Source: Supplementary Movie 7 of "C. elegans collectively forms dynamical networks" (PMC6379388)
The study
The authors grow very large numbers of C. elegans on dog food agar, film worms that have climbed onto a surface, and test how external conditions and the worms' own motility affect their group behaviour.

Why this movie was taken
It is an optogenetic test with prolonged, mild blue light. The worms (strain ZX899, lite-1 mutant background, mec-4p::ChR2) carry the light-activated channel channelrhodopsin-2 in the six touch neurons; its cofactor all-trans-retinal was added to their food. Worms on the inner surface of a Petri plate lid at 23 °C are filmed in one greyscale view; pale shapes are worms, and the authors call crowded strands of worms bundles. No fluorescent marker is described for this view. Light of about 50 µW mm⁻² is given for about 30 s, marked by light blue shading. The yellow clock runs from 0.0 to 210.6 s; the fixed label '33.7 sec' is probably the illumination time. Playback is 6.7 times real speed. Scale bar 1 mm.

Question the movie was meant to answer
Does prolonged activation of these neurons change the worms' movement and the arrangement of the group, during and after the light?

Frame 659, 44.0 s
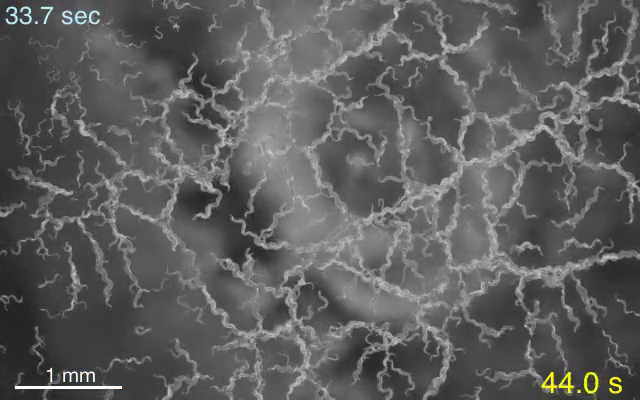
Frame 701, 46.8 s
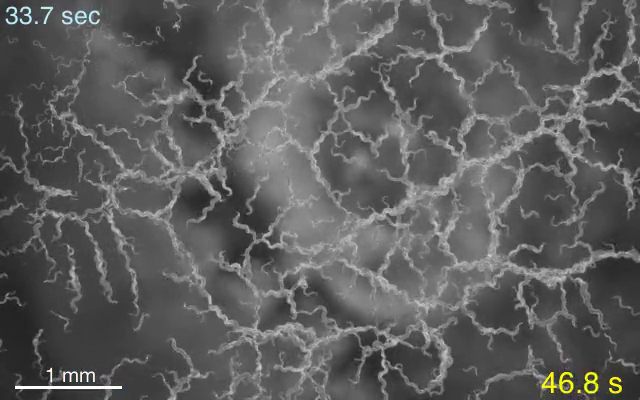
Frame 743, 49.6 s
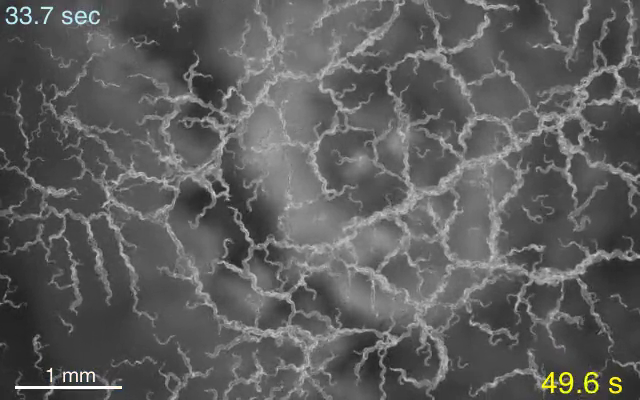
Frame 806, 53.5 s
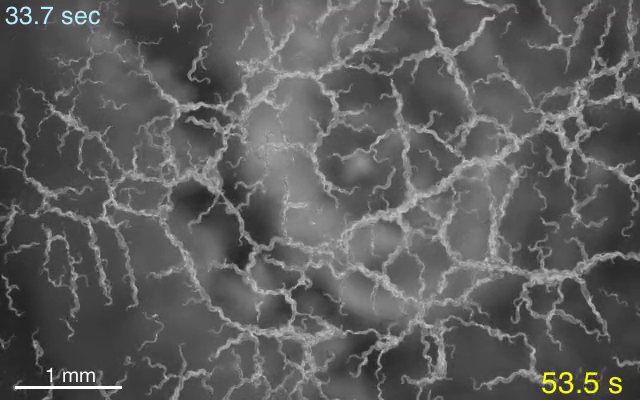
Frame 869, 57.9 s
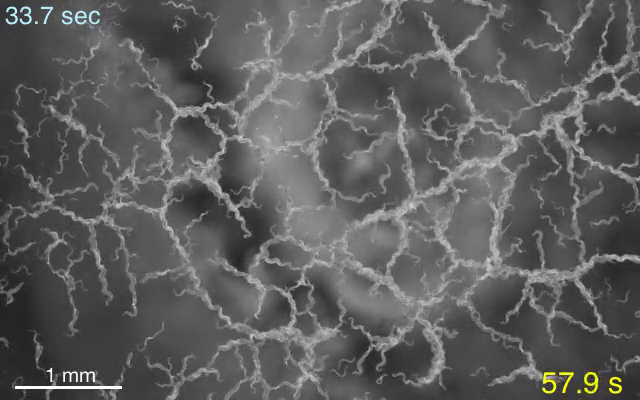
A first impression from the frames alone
A strand tip stays pinned to one spot for nearly three minutes while the worms around it keep rearranging. In the close-ups, a triangular tip or node sits at almost the same place from about 44 s to 210.6 s. Links on every side of it form, swap and break, and the branch reaching it narrows, widens and loses partners. No other free end in the sampled frames is this fixed. The notes treat free ends as crawling or retracting and do not describe an anchor. A fixed anchor could be a water droplet, secreted material, debris, a surface defect or an immobile worm. Because it lies on the old bundle track, local pinning sites could help explain why the later network partly keeps the old course. The cause is inference.

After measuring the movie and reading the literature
Two fixed spots hold worm strands
After light breaks up the worm bundles, a bright triangular spot about 0.08 mm wide stays in one place for nearly three minutes while different worms attach and leave, most likely because it is a small wet speck stuck to the lid, and at least one other strand end in the same view stays almost as still.

The test that would settle the cause, imaging the bare lid or adding beads, cannot be run on this movie. What can be tested is whether the spot is fixed, and whether it alone is.

It is fixed. When prolonged light opens the bundles, worms spread into thin strands that gather into a new network. One bright triangle sits at the same pixel in 36 of 36 printed samples from about 38 s to the end and within 3 pixels in every frame from 42 s. Late in the movie its centre varies by 0.2-0.3 pixel, about 2-3 µm. Strands join at up to three corners. The upper one is always occupied; the others are gained and lost repeatedly. Through this the core, about 75 µm across, keeps its shape and a small spike, as an object would and a succession of tips would not.

It is not alone. My first tracking of 211 ends and 163 junctions from 44 s singled it out, but that test missed a case. A second strand end, on the old lower bundle, stays within 3 pixels in 94-100% of frames from 42 s. Its outline changes as worms loop around it, and no constant core can be seen. A junction elsewhere is also steady from 60 s. So the reader's statement that no other end is this fixed is wrong; what sets the first spot apart is its constant bright core.

It is a steady bright point in the blue light from about 17 s. Before the light it is buried in the bundle and I cannot show it was there: 4.6% of bundle positions match as well.

I infer a wet fleck of debris holding worms by surface tension (about 65%). The field contains another star-shaped fleck, bare at several times, and the paper attributes worm attachment to surface tension. Against this, the node is never seen bare; the other fleck and a comma-shaped speck in Movie 6 hold no lasting strand; and the second held end shows no distinct object. A curled worm or a droplet remains possible.

The idea that such pins preserve the old network course is not supported. Both held spots lie on old bundles, but two are too few and the large bundle re-formed elsewhere. No held strand was found in Movies 6 or 8, a weak negative.

The text, all four figures and the supplements as read do not report it. Tethered obstacles shaping moving groups are known in theory, and capillary holding in worms. This is a real but ordinary detail.

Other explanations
1. Immobile, coiled or dead worm(s): ~15%. The ~75 µm core is far shorter than a worm (431 µm), but a curled, end-on or broken worm is not excluded; halted worms make up about 21% before light, though light is said to set all of them moving. 2. Water droplet or surface defect without a solid object: ~15%; the constant triangle with a spike fits a solid better, resolution cannot decide. The (446,286) end, which lacks a constant outline, could be this kind or slow looping worms. 3. Ordinary settling: thin strands left behind in a slowing network stay put without any anchor; ~4% for the node because its core is fixed from 38-42 s, more plausible for (413,208) and (446,286). 4. Successive unrelated tips or an optical artefact: ~1%; core shape and position constant while strands connect to it. 5. The wider claim that pins make the network remember its course: not supported. The bundle through the node re-formed elsewhere, leaving a side branch. Both held spots (2 of 2) lie on old bundles, but bundles held most worms and no random-position test was done. Two other always-bright sites, (395,341) and (583-585,93), also lie on old bundles but drift or change (395,341: within 3 px 0-26% after 100 s; both).

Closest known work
PMC6379388 (source, opened): surface tension holds worms together; halted worms stabilise bundles; no fixed anchor. PMC7519010 (opened at passages), nearest in idea: aligning self-propelled particles among obstacles tethered to fixed points give trails, bands and clusters; theory only, no worms or water adhesion. PMC7202895 (opened at passages): capillary menisci around C. elegans hold fluid in aggregates; no pinning to debris in those passages. PMC3898767 (abstract only): worm-stars from bacterial adhesion; different, worms die stuck to one another. What is left as new: one clear example of a living worm strand held at a fixed point while its worms exchange. The search was limited to open titles and abstracts.

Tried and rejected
Uniqueness by tracking all ends and junctions from 44 s: rejected as proof, because its large template missed the held end at (446,286). Persistence map for more anchors: (395,341) and (583-585,93), rejected after close-ups and tracking. Texture stability map: node at the 99th percentile, but several strand sites, including (446,288) at 0.956 and (413,208) at 0.945, and some background spots rank above its 0.90; not decisive and partly against uniqueness. Phase-median templates: control strand sites also stay high (446,286: 0.96-0.99 from 30 s; 413,208: 0.92-0.98 from 42 s). Pre-light detection: ambiguous. Movies 6 and 8: none found; Movie 6 persistence maps mostly mark thick bundles.

